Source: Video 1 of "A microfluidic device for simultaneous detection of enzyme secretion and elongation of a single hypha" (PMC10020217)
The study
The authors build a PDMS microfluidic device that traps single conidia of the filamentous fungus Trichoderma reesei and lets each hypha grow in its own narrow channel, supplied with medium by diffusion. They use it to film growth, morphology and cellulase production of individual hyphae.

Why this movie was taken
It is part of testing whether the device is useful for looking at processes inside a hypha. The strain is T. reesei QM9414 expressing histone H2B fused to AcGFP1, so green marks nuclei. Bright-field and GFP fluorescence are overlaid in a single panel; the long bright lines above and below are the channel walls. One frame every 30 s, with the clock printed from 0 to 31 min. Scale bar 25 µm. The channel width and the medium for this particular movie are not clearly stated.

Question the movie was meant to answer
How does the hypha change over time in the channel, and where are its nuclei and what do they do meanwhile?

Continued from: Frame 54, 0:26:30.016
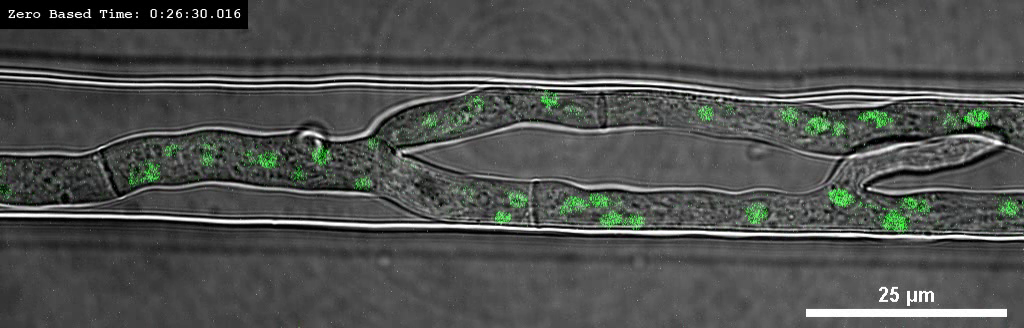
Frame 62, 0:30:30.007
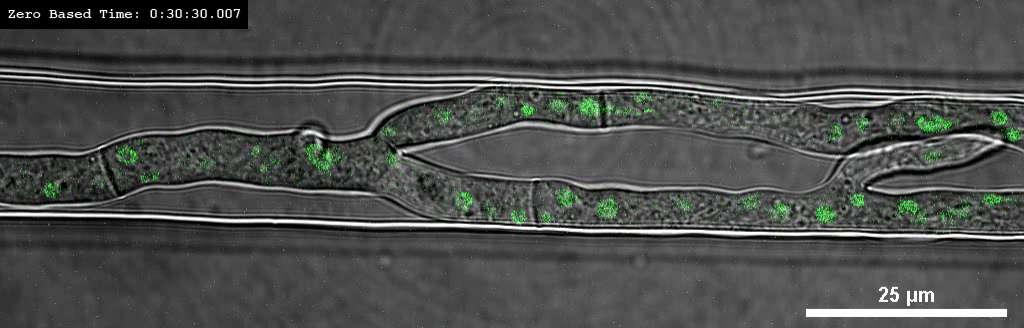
The hypha's newest branch now clearly holds a nucleus, but it moves toward the base and did not visibly come through the mouth. The nucleus waiting at the mouth until 27:00 slides under the crotch by 27:30 and lies in the main limb by 28:00, diverted like its predecessors. At 29:30 chromatin appears well inside the branch, near where it meets its neighbour, then shifts back about 2 µm by 30:00 and 1 µm more by 30:30. A nucleus probably entered earlier outside the focal plane and is now returning. The retrograde drift argues against strong tipward flow there; motors or backflow could drive it. The branch apex is hidden, so its growth cannot be judged.

The third septum is passable but probably narrowing. At 27:00 a nucleus straddles it at nearly full width, whereas from 29:30 only a thin thread crosses its middle, with a broader body behind. Mature septal pores in T. reesei are only about 0.2 µm wide [PMC12069525], so a nucleus would have to squeeze. Signals continue on both sides of the other two septa.

Transport stays uneven, mostly 6–9 µm/min in the main limb, whereas one large nucleus near the branch crossing slows from about 7 to 3, probably through drag or tethering. Division is not shown.

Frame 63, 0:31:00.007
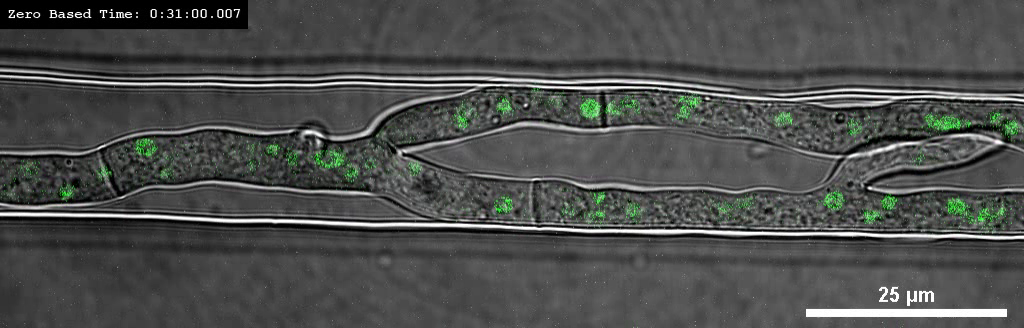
The hypha ends the movie still moving nuclei through its septated network, but the nucleus in its newest branch keeps moving backward. It shifts another 1.5 µm or so toward the base, about 4 µm since it appeared at 29:30, which supports weak or reversed flow there or motor pulling. Its dimming probably reflects defocus. Meanwhile, the nucleus beside the crotch continues along the main limb.

In the older branch, the thread across the septum has gone. Chromatin now lies just ahead of the partition, while a bright round nucleus rests against its rear face. One nucleus has probably squeezed through and the next is held up, although both could be parts of one. Chromatin also overlaps the trunk septum. The large nucleus near the branch crossing still creeps at about 3 µm/min, favouring local drag or tethering.

The likeliest trunk match moves only about 4 µm/min, against 8–12 in the main limb. This reverses the earlier pattern and weakens my idea that trunk flow divided among tips sets the speeds; motors probably contribute. Over 31 min, nuclear redistribution supplies the limbs without any resolved division.

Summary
A *Trichoderma reesei* hypha extends at its tips while a shared stream of cytoplasm and nuclei follows from behind. In filamentous fungi, vesicles feed apical growth and turgor stretches the soft tip wall. Here the main apex advanced steadily at about 7 µm/min until it left view by 16:30. Two branches arose about 17–20 µm behind it, the first clear by 7:30 and the second by 15:30–16:00, so new secretory sites probably formed there, at no visible cost to the main tip. H2B-AcGFP1-marked nuclei appeared at 2:30 and trailed the main apex by 20–35 µm. They entered the first branch from 11:30. The second branch slowed after about 18:00 as it crossed its neighbour, and from about 20:30 its apex was hidden. Nuclei repeatedly snagged at its mouth and were drawn into the main limb; one seen well inside from 29:30 drifted back toward the base. Septa grew across the trunk (18:30–20:00), main limb (24:00–25:00) and older branch (26:00–26:30), yet nuclei apparently kept crossing them. Flow and motors probably both move nuclei.

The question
The movie answers the question partly. It shows clearly that the hypha elongates, bends at the channel wall, forks, branches again and septates: compare 0:00, 16:00, 22:30 and 31:00. It also shows that many nuclei occupy the tube, stay out of the extreme apex, advance with growth and distribute unequally among limbs (16:00, 19:00). Most move forward at 4–12 µm/min, stretching or pausing at forks; at least one moves backward (29:30–31:00). It does not show whether they divide: none visibly did, but single-plane imaging, weak signal and 30 s intervals could hide mitosis. Nor does it separate flow from motors, and the tips are lost from view late on.

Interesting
Nuclei drape around the second fork's crotch (19:00) and mostly divert into the main limb. In an oomycete, nuclei likewise stretch and anchor at branch points, less so when microtubules are depolymerized [PMC6775453]. The snagging is clear; that it limits branch growth is only a guess, since the first branch grew over 20 µm without a visible nucleus. Three-dimensional imaging with a microtubule label, comparing many forks, would test this and show how the retrograde nucleus got into the branch.

Nuclei pass septa while these are still forming: one spans the gap between the trunk's ingrowing wall stubs at 19:00, and a nucleus crosses the older branch's septum broadly at 27:00 but only as a thread from 29:30. This suggests openings that narrow yet stay open, as most *T. reesei* septal pores do [PMC12069525]. I am fairly confident of passage, less so of narrowing. Membrane and actin labels at faster frame rates could show both.

Nuclei move unevenly: one creeps at 3 µm/min while neighbours pass, and others grow forward extensions. This argues against uniform flow, but does not prove motor pulling. Tracking inert particles beside nuclei, then acutely disrupting microtubules or changing the osmotic gradient, could separate flow, motors and tethering.

